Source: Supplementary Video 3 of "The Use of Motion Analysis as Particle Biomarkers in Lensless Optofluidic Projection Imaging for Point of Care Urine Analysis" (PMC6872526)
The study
The authors build a low-cost imager without lenses, in which fluid in a removable microfluidic channel lies directly over a camera sensor, and test whether the appearance and motion of particles can help identify the constituents of urine.

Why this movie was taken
Blood was tested as a simpler sample before patient urine. Human whole blood from healthy donors, treated with anticoagulant, was diluted 1:100 in PBS and injected by hand with a syringe into a PDMS channel 80 µm high and 1 mm wide, separated from the sensor by a thin film. Nothing is stained: a white LED above casts grey-scale shadows of the particles onto the sensor, so height in the channel affects size and sharpness. Single panel, 180 frames. Samples were typically filmed at 25 frames per second, with a stated flow of about 500 µm/s; this file's own timing is not given. Sensor pixels are 1.12 µm; no clock or scale bar is visible in the supplied frames.

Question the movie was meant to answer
What do the particles in diluted blood look like in this imager, and how do they move and change in appearance over time?

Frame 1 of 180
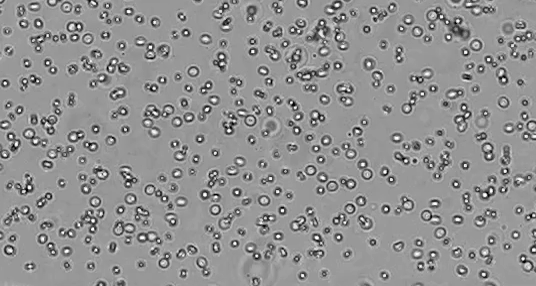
This is diluted human blood, so nearly all the particles should be red cells: flexible biconcave discs, about 7–8 µm wide, packed with haemoglobin and lacking a nucleus. In whole blood they outnumber platelets roughly twenty to one and white cells several hundred to one. Their membrane skeleton lets them bend and recover in capillaries. Here, shear in a channel about ten cell diameters deep can carry, tilt and tumble them, while their density, greater than that of PBS, makes them sink. The movie asks whether such motion and the changing shadows help identify cells.

At the start, the cells are dispersed and mostly intact in outline, with no widespread lysis evident. Many cast a compact shadow with a bright centre and dark rim, as expected from a cell refracting light like a small lens; others appear as wider rings or ovals, probably reflecting different heights and tilts. The few faint, broad halos are probably particles far from the sensor. Pairs and short chains could be touching cells or cells overlapping at different depths. Dilution also thins the fibrinogen that promotes rouleaux, so true stacking should be weak. The coarse dark patches may be clumps or debris; white cells and platelets cannot be assigned confidently. One frame cannot yet show flow.

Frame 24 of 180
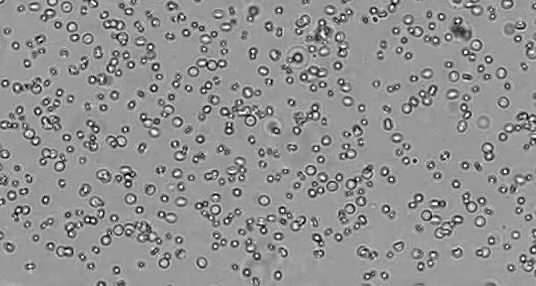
The red cells have split into two populations: many are carried rightward along the channel by the flow while others stay put. Numerous single cells, including wide rings, ovals and compact shadows, keep their positions and shapes. Between them the moving cells advance at very different rates, from a fraction of a ring width to about two ring widths per frame, as laminar flow would carry cells at different heights. The stationary cells have probably settled on a wall and stuck, where fluid speed falls toward zero and adhesion can resist the remaining drag. Moving cells include wide rings as well as compact shadows, so outline does not separate the populations. Steps shorten somewhat by the end of the interval, so the flow is probably slackening.

This clarifies the earlier pairs. On the left, one oval doublet resolves into a stationary single cell, so a passing cell had probably overlapped or briefly touched it. A nearby cluster and the coarse dark patches persist, suggesting attached material. The faint halos also stay fixed, so they are more likely on the far wall or contamination than drifting cells. No clear lysis or growing aggregation appears.

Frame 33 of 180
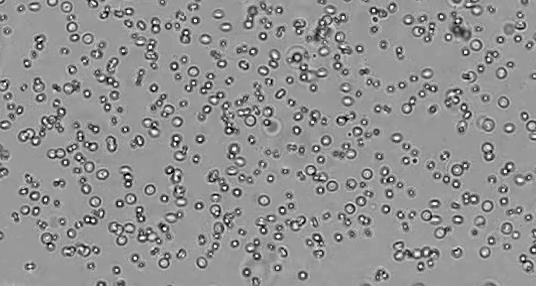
The moving red cells keep travelling rightward along the channel, at clearly different speeds. On the left, a wide ring-shaped cell emerges from behind a stationary cell, crosses the open gap and comes to overlap a second stationary cell downstream. A nearby ring covers only about a quarter of that distance per frame. Such a spread fits laminar flow, in which cells near mid-height are carried fastest and those close to a wall lag, although height was not measured.

Neither stationary cell is displaced, and the first keeps its outline after the ring leaves, so that doublet was probably a chance overlap at different heights rather than adhesion or rouleaux. Two slower compact cells also draw into an elongated shadow as they move, perhaps overlapping or tilting in shear.

Wide rings and compact cells both move and both occur among the attached cells, which persist, with no evident lysis.

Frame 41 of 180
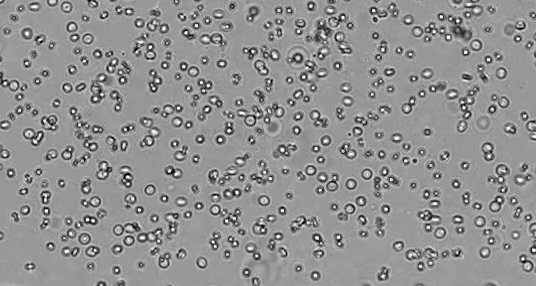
The flow slackens while it keeps carrying red cells past attached neighbours, without dislodging the ones that can be followed. Fast and slow cells alike shorten their steps, to roughly half by the end of the interval, as falling pressure from a hand-held syringe would cause. Left of centre, a compact cell starts beside one stationary cell, crosses a gap, merges with the shadow of a second, then emerges downstream. The merged shadow briefly darkens and gains a broader rim, yet both cells look compact again afterwards and the second has not shifted. Passage at different heights explains this better than adhesion or a lasting shape change.

Farther upstream, what is probably the slower pair from the last note resolves into two compact cells, one pulling slightly ahead. This favours overlap over a single tilting disc, although brief contact is possible. They cover only about a quarter to a third of the passing cell's distance, probably because they ride nearer a wall.

Compact shadows therefore occur in fast, slow and attached cells, so appearance alone does not reveal motion. Lysis and growing aggregates remain absent.

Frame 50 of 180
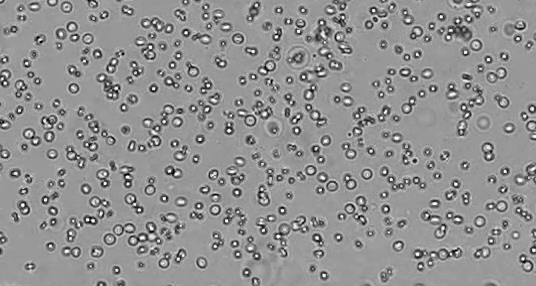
A slowly drifting red cell now appears to turn in the shear, the first good candidate for tumbling. Left of centre, it begins as a round ring above a stationary ring. While moving rightward by about one ring width, it narrows through an oval to a short, dark rod, as a disc would when turning from face-on toward edge-on. Its stationary neighbour stays round. Near a wall, fluid speed changes steeply with height, so opposite sides of a cell are dragged unequally. In other studies, red cells in thin media such as PBS tumble at low shear. A full turn is not seen, and deformation or a change in height could contribute.

Nearby, a compact cell covers about twice that distance, crossing a stationary ring that reappears unshifted. Upstream, an elongated shadow separates into an attached compact cell and a slow ring, again favouring overlap or brief contact over lasting adhesion. Changing appearance in a tracked cell may therefore carry information that a single shadow lacks.

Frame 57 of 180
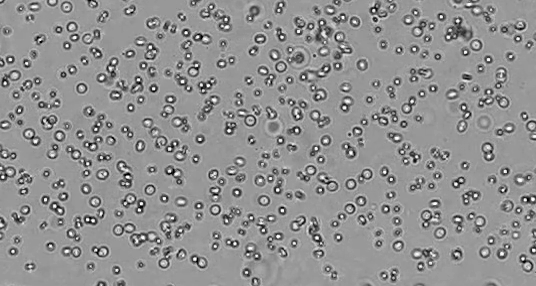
Red cells at different speeds keep catching and passing one another, and here the meeting itself creates a misleading appearance. On the left, a compact cell trails another by about a cell width. When the two line up, their shadows fuse into one dark, mottled disc, which then splits into mirrored halves and resolves into two compact cells, the faster one now ahead. The same sequence occurs nearby over at least one stationary cell, which keeps its place after the visitor leaves. The mottling therefore probably comes from combined light diffraction by two cells at different heights, although brief contact is possible. A single mottled frame could be mistaken for a spiky (crenated) red cell or granular white cell.

A separate slow, rod-like cell broadens into an oval while drifting roughly one cell length. This is the opposite of the earlier narrowing, and fits a disc turning back toward face-on, though a full tumble is still unproven. Attached cells persist, without evident lysis or growing aggregates.

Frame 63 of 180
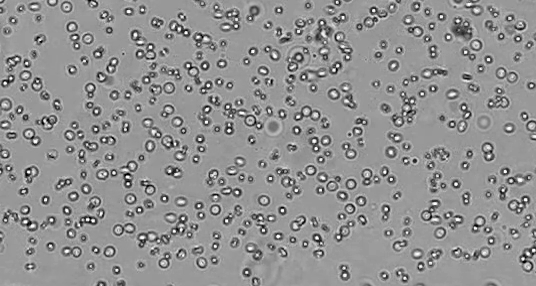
The flow itself seems to quicken, because red cells in separate places speed up together. Right of centre, a broad oval cell begins fused with a stationary ring as one dark, mottled shadow and shifts little at first. Within about three frames it pulls clear and then travels rightward steadily, ending several ring widths downstream. A wide cell farther upstream and several slower rings also creep, then speed up over the same frames. The slower rings still cover less than half the wide cell's distance per frame, as expected if laminar flow rises at every height while cells near a wall keep lagging. Hand pressure on the syringe is the probable cause, though uneven frame timing could mimic it.

The ring left behind is round and unshifted, as are other attached cells, so adhesion withstands this modest rise in drag. Speed is therefore a useful marker only when compared with neighbours in the same frames. Lysis and growing aggregates remain absent.

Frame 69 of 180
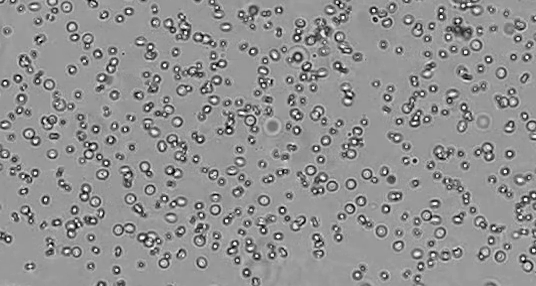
A slow red cell now gives the clearest case for tumbling so far. On the left, a round ring slides out from beside a slower compact neighbour and moves downstream by about two ring widths. On the way it narrows along the flow into a tall oval, then a thin, tilted bar, and finally a small, faint shadow. This is what a disc turning end over end would show, from face-on to edge-on. It does not broaden again here, so a full turn remains unproven, and deformation or a height change could contribute.

Just above, a faster rod-like cell lies along the flow, crosses a stationary ring and emerges with its shape intact. It may be a disc rolling on edge like a wheel, a motion known for red cells in sheared, thin media, although two aligned cells could look similar. A wide ring also stays round until other shadows overlap it.

Thus orientation behaviour varies between moving cells. Many attached cells hold position, without evident lysis.

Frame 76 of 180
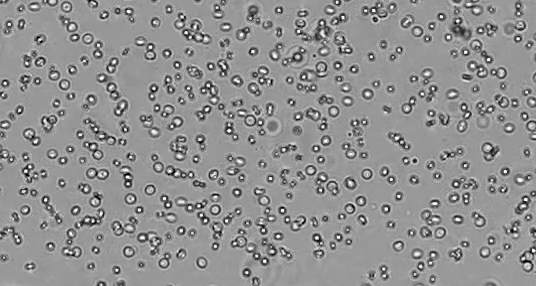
The slow red cell that had turned edge-on now broadens again, completing what looks like an end-over-end half turn. On the left, its small, faint shadow widens through a tilted rod and an oval to a round ring within about five frames, while it keeps creeping downstream on the same line. This return to the starting outline is better explained by a turning disc than by lasting deformation or a change of height.

Other wide rings do not turn visibly here. One creeps rightward by little more than a ring width, pulling away from a compact neighbour yet staying circular, while attached rings below it hold position. Just beside it, another covers nearly its own width each frame, also round until it meets compact cells and becomes an elongated shadow, where overlap hides any turning. They may simply be face-on between turns; the interval is too short to tell.

A dark, mottled disc also appears apart from other cells. Overlap explains this less readily than the earlier mottling, and a red cell high in the channel, a crenated cell or a white cell remain possible.

A line of compact cells seen at the end is made of drifting cells, whereas a short column farther downstream has held its place since the start. Alignment alone is therefore no evidence of rouleaux.

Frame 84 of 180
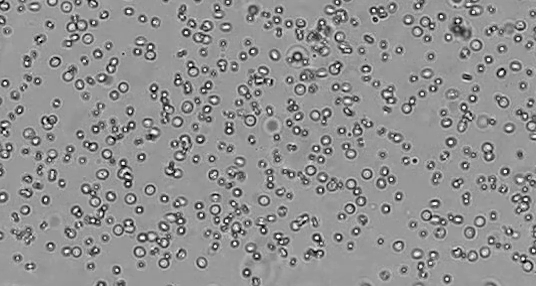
A second moving red cell makes what looks like an end-over-end half turn, and it is probably the faster wide ring that stayed round in the last interval. Left of centre, it begins as a tilted oval, narrows over about three frames to a faint, thin bar, crosses a stationary oval cell, and emerges on the same line and at a similar pace as a broad, round ring. This fits a disc turning edge-on and then face-on again. Overlap hides part of the turn, so identity rests on its steady path. A long round spell followed by a quick turn is what shear does to a rigid disc, which lingers near flow alignment. If filmed at the usual 25 frames per second, the roughly 0.3 seconds taken would suit the shear expected at the stated flow.

Below it, the slow ring that turned over earlier moves about half as fast and now stays face-on. It meets a stationary ring, fuses with it into one mottled shadow, then emerges still round, leaving its neighbour in place. The two were probably at different heights despite similar shadows, so ring width alone is a poor guide to height. Attached cells persist, without evident lysis.

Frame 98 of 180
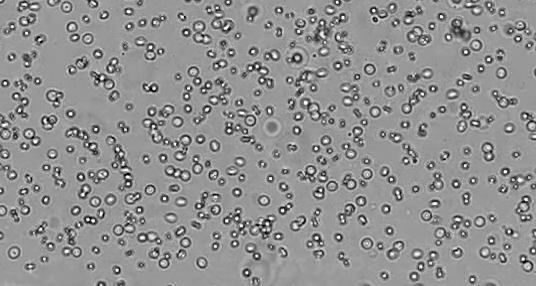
The attached column of red cells on the left has gained a member, so slow cells can be captured. Its lower cells have held since the start of the movie. A compact cell that crept up to one end of the column in the last interval now stays there throughout. A broader cell overlapping the column at the start moves off downstream without pulling any away, and other cells pass too. Capture explains this better than passing overlap, although adhesion to the film and contact with neighbours cannot be told apart. By the end more compact cells crowd the same end, too recently to count.

Two rings turn over beside it. The broader cell narrows to a thin bar as it clears the column and is a round ring again about four frames later. A slow ring just upstream narrows to a dark, thin shadow and is round again within about six frames, having advanced less than one ring width. Turning therefore occurs in cells barely moving, as expected close to a wall where shear is steepest. Two other slow rings stay round.

Fast and slow cells now alternate short and long steps together. Such abrupt shared changes suggest uneven frame timing more than pulsing flow.

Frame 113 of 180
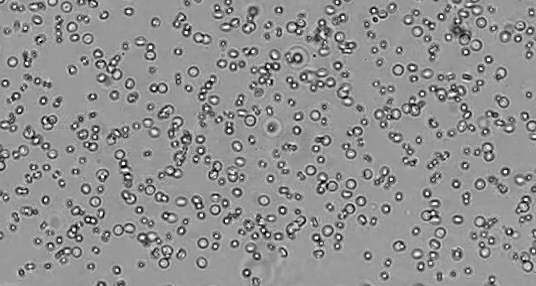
The red cells form another dense column across the flow, assembling from cells that drift in, while the earlier attached chain gains another member. Left of centre, a slow ring pulls away from a stationary oval and stays largely round over about two ring widths. It then fuses with an attached ring into one dark, mottled shadow. Several compact cells reach the attached cells just below at about the same time. Attached cells could act as obstacles that hold late arrivals, but simple overlap is equally possible in this new column, where none has yet been followed long enough.

At the earlier chain the outcome is clearer. The slow ring that had just turned over beside it comes to rest at its free end and holds there, round, for about ten frames while compact cells pass. It has probably stuck to the wall or to its neighbour.

Below the new column, one ring moves about twice as fast as another beside it, and both stay round until overlap. Similar ring shadows again hide different speeds, probably from different heights.

An attached cell nearby stays mottled before and after other shadows cross it. A passing neighbour therefore cannot explain all mottling; a stacked pair or crenation is possible. Widespread lysis is not evident.

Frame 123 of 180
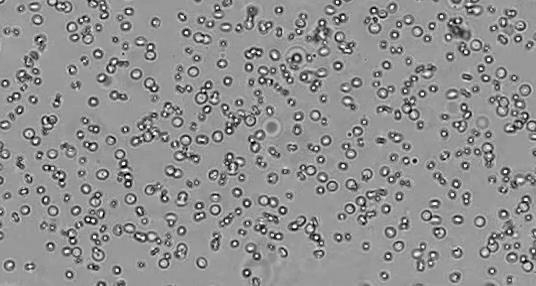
Wide, ring-shaped red cells travel far without visibly tumbling, while a neighbour turns over. Right of centre, two rings on parallel paths cover several ring widths. The lower is faster, yet both look circular when separate. The lower crosses an attached oval that stays in place. The upper's speckled centre clears as it travels, so mottling need not mark lasting crenation or a white cell. They probably ride where shear is weak, or are between turns.

A short way upstream, a slower ring narrows over about three frames to a thin, dark shadow, then broadens through an oval to a round ring on the same path, a half turn in mostly open fluid.

The cells take short and long steps in the same frames. Such abrupt, shared changes again suggest uneven frame timing, though pulsed flow remains possible.

Nearby, a small, solid dark spot without the usual bright centre reappears beside an attached compact cell as others move away. It has held this place since the start of the movie, so it was uncovered rather than newly captured, and could be a red cell, platelet or debris. Many attached cells persist, without evident widespread lysis.

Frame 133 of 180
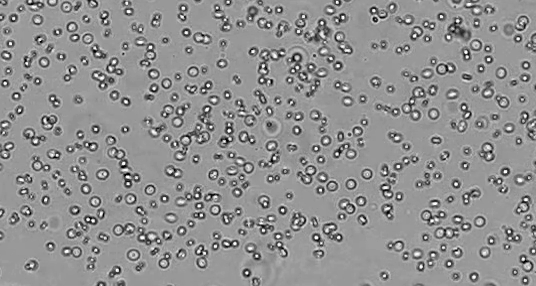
A crowded group of red cells left of centre loosens as the flow continues, so much of it was temporary. At the start it includes a dark, mottled shadow, several ring widths downstream of the column from frame 113. This resolves into two stationary ovals and a wide ring that creeps downstream from between them, still circular, while compact cells nearby drift away. The ovals are probably attached cells that the ring was crossing at another height, though weak contact could also have slowed it. In the column itself compact cells also move on, but an attached ring, oval and small cells stay. The attached chain farther upstream persists.

Right of centre, one cell instead stops. A tilted oval drifts in, shrinks to a small, dark shadow as if edge-on, broadens again and then holds its place, so turning does not prevent capture.

Above the loosening group, another wide ring travels about three to four times faster than the creeping one. It becomes mottled on meeting a compact cell, clears, then ends as a narrow, tilted shadow, probably turning edge-on.

Besides the fixed halos, a faint, blurred disc drifts downstream, so some are probably moving particles far from the sensor. Widespread lysis remains absent.

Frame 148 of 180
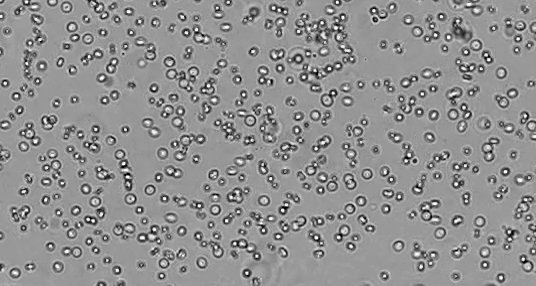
A slow red cell that had kept its round outline now turns, which links the non-tumbling and tumbling behaviours. Left of centre, the ring that crept from between two attached ovals stays round at first, then narrows over a few frames to a tall oval and a thin, tilted shadow, and begins to broaden again. It advances only slightly more than a ring width, while both ovals hold position. In simple shear, a rigid disc lingers near flow alignment, seen face-on here, and flips comparatively quickly, so persistently round rings may simply be between flips.

Other cells show the same. The fast ring that ended the last interval as a narrow, tilted shadow is round again within about four frames. Near the upstream end, another slow ring narrows to a thin, dark shadow and starts to broaden while moving about one ring width.

Just above the ovals, two rings travel farther, round when clear of other shadows. One reaches a fixed, faint halo. A small, sharp spot lying on that halo moves out downstream while the halo's blurred core stays, so the spot was probably a separate slow cell and the halo something far from the sensor.

The upstream attached chain persists, without evident widespread lysis.

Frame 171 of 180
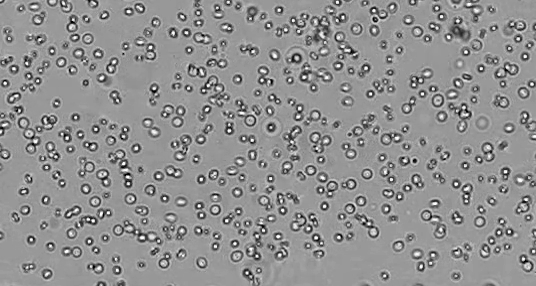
Some slow red cells now come to rest while faster ones keep passing, so the attached layer is growing. Near the upstream end, the slow ring that had turned edge-on broadens to a round ring, creeps a little farther, then holds its place. Right of centre, a tilted oval narrows to a thin rod, broadens again and stops likewise. Both cells are near a wall, judging by their slow pace, and turning may bring part of the membrane into contact, although contact is not seen.

Other cells share lanes without sticking. The ring that had reached the fixed halo leaves it, crosses an attached cell and comes out still round. A second ring follows on nearly the same line at less than half the speed, probably because it rides lower. The ring that left the two ovals becomes round again, completing its half turn, and creeps on.

Above them, another ring crosses a stationary oval, narrows to a thin, tilted oval and broadens to a ring again farther on, all on one path.

A sharp spot now centred in the halo is probably a passing compact cell, since the blurred core was there before it. The small solid spot and upstream chain hold, without evident widespread lysis.

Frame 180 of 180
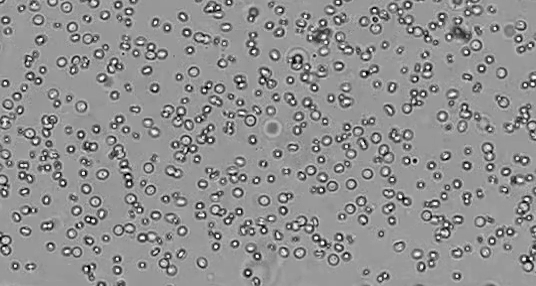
The red cells end the movie in a suddenly faster stream over a larger attached layer. Just after frame 172 the steps of moving cells more than double and stay long to the end. In the same few frames many attached cells shift downstream by at most about a tenth of a ring width, and about a quarter change outline without leaving. Uneven timing alone could not do that, so a push on the syringe is probable. It may have nudged the chip slightly, because attached cells showed no such shift during the similarly long steps at the start; stronger drag leaning them is the alternative.

Right of centre, a wide ring turns mottled, crosses a stationary ring that stays put, then draws level with and slightly passes a slower cell. That cell probably begins as a dark, tilted rod and broadens to a plump oval, as a disc turning toward face-on would, but overlap interrupts the track.

The sharp spot has left the halo while its blurred core remains. Between the opening and frame 172, at least 38 places that were empty came to hold a fixed cell, and only one was vacated, so capture is slow but progressive. No widespread lysis is evident. Motion mainly reports flow, height, orientation and adhesion, and does not by itself identify cells.

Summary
Diluted red cells behave as two populations: some are carried rightward by laminar flow, while others stay attached, probably to the channel walls. Moving cells share lanes at different speeds, probably because fluid moves faster away from the walls, and rarely dislodge attached ones. The flow is uneven: typical steps fall to about a third by frames 41–57, partly recover around frame 59, and more than double just after frame 172. The attached layer grows slowly. Between the opening and frame 172, at least 38 empty places come to hold a fixed cell and one is vacated. One small upstream chain, partly present from frame 1, gains a compact cell near frame 83 and a ring near frame 102; a looser group near frame 123 mostly disperses. Several discs make half turns, narrowing to a thin bar and broadening again within roughly six to twelve frames (63–75, 76–84, 84–98, 113–123, 133–154). Shadows also fuse or turn mottled, then usually resolve into separate cells. No widespread lysis is evident.

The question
The movie answers partly. Blood particles appear as compact bright-centred shadows, wide rings, ovals and brief rods; coarse patches and faint, broad halos also occur. They stay attached, creep, travel faster or stop. Their appearance changes through turning (50, 69–76, 84, 98, 123, 148) and overlap (57, 133, 171). Alternating short and long steps shared by fast and slow cells (from about frame 90) suggest uneven frame timing, whereas the last speed-up comes with slight shifts and outline changes in attached cells, so a push on the syringe is likelier. Compact and ring shadows both occur in moving and attached cells, so one shadow predicts motion poorly. Tracking separates overlap from turning, but height is unmeasured, crowding breaks tracks, and white cells and platelets cannot be confirmed.

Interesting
1. Attached red cells include wide rings and compact shadows throughout. They might lie on opposite walls, or compact cells might have rounded up near the surface, as red cells can in protein-free saline. The difference is clear; the cause is uncertain. Focus through both walls with a microscope, then repeat with albumin or coated surfaces.

2. Rings stay round for long spells, then turn quickly; one slow ring turns twice, near frames 68 and 88. This fits intermittent tumbling with pauses near flow alignment, and the paper's companion movie of a single red cell in urine also shows brief flips between round spells. I am fairly confident, though overlaps interrupt some tracks. Use higher dilution, steady pumping and known frame timing, and compare flexible with chemically stiffened cells.

3. Some slow rings turn edge-on, broaden and then stop for good (frames 140–171). Turning close to a wall might help membrane touch it, or stopping and turning may both just mark cells nearest the wall. The stops are clear; the link is a guess. Compare capture rates of turning and non-turning cells at matched speed, with and without albumin.

4. A small, solid dark spot lacks a bright centre and stays fixed from frame 1 to 180. It could be an attached platelet, a dense, rounded red cell or debris. Label platelets (CD41) and red cells (CD235a) and image the same spots by fluorescence.

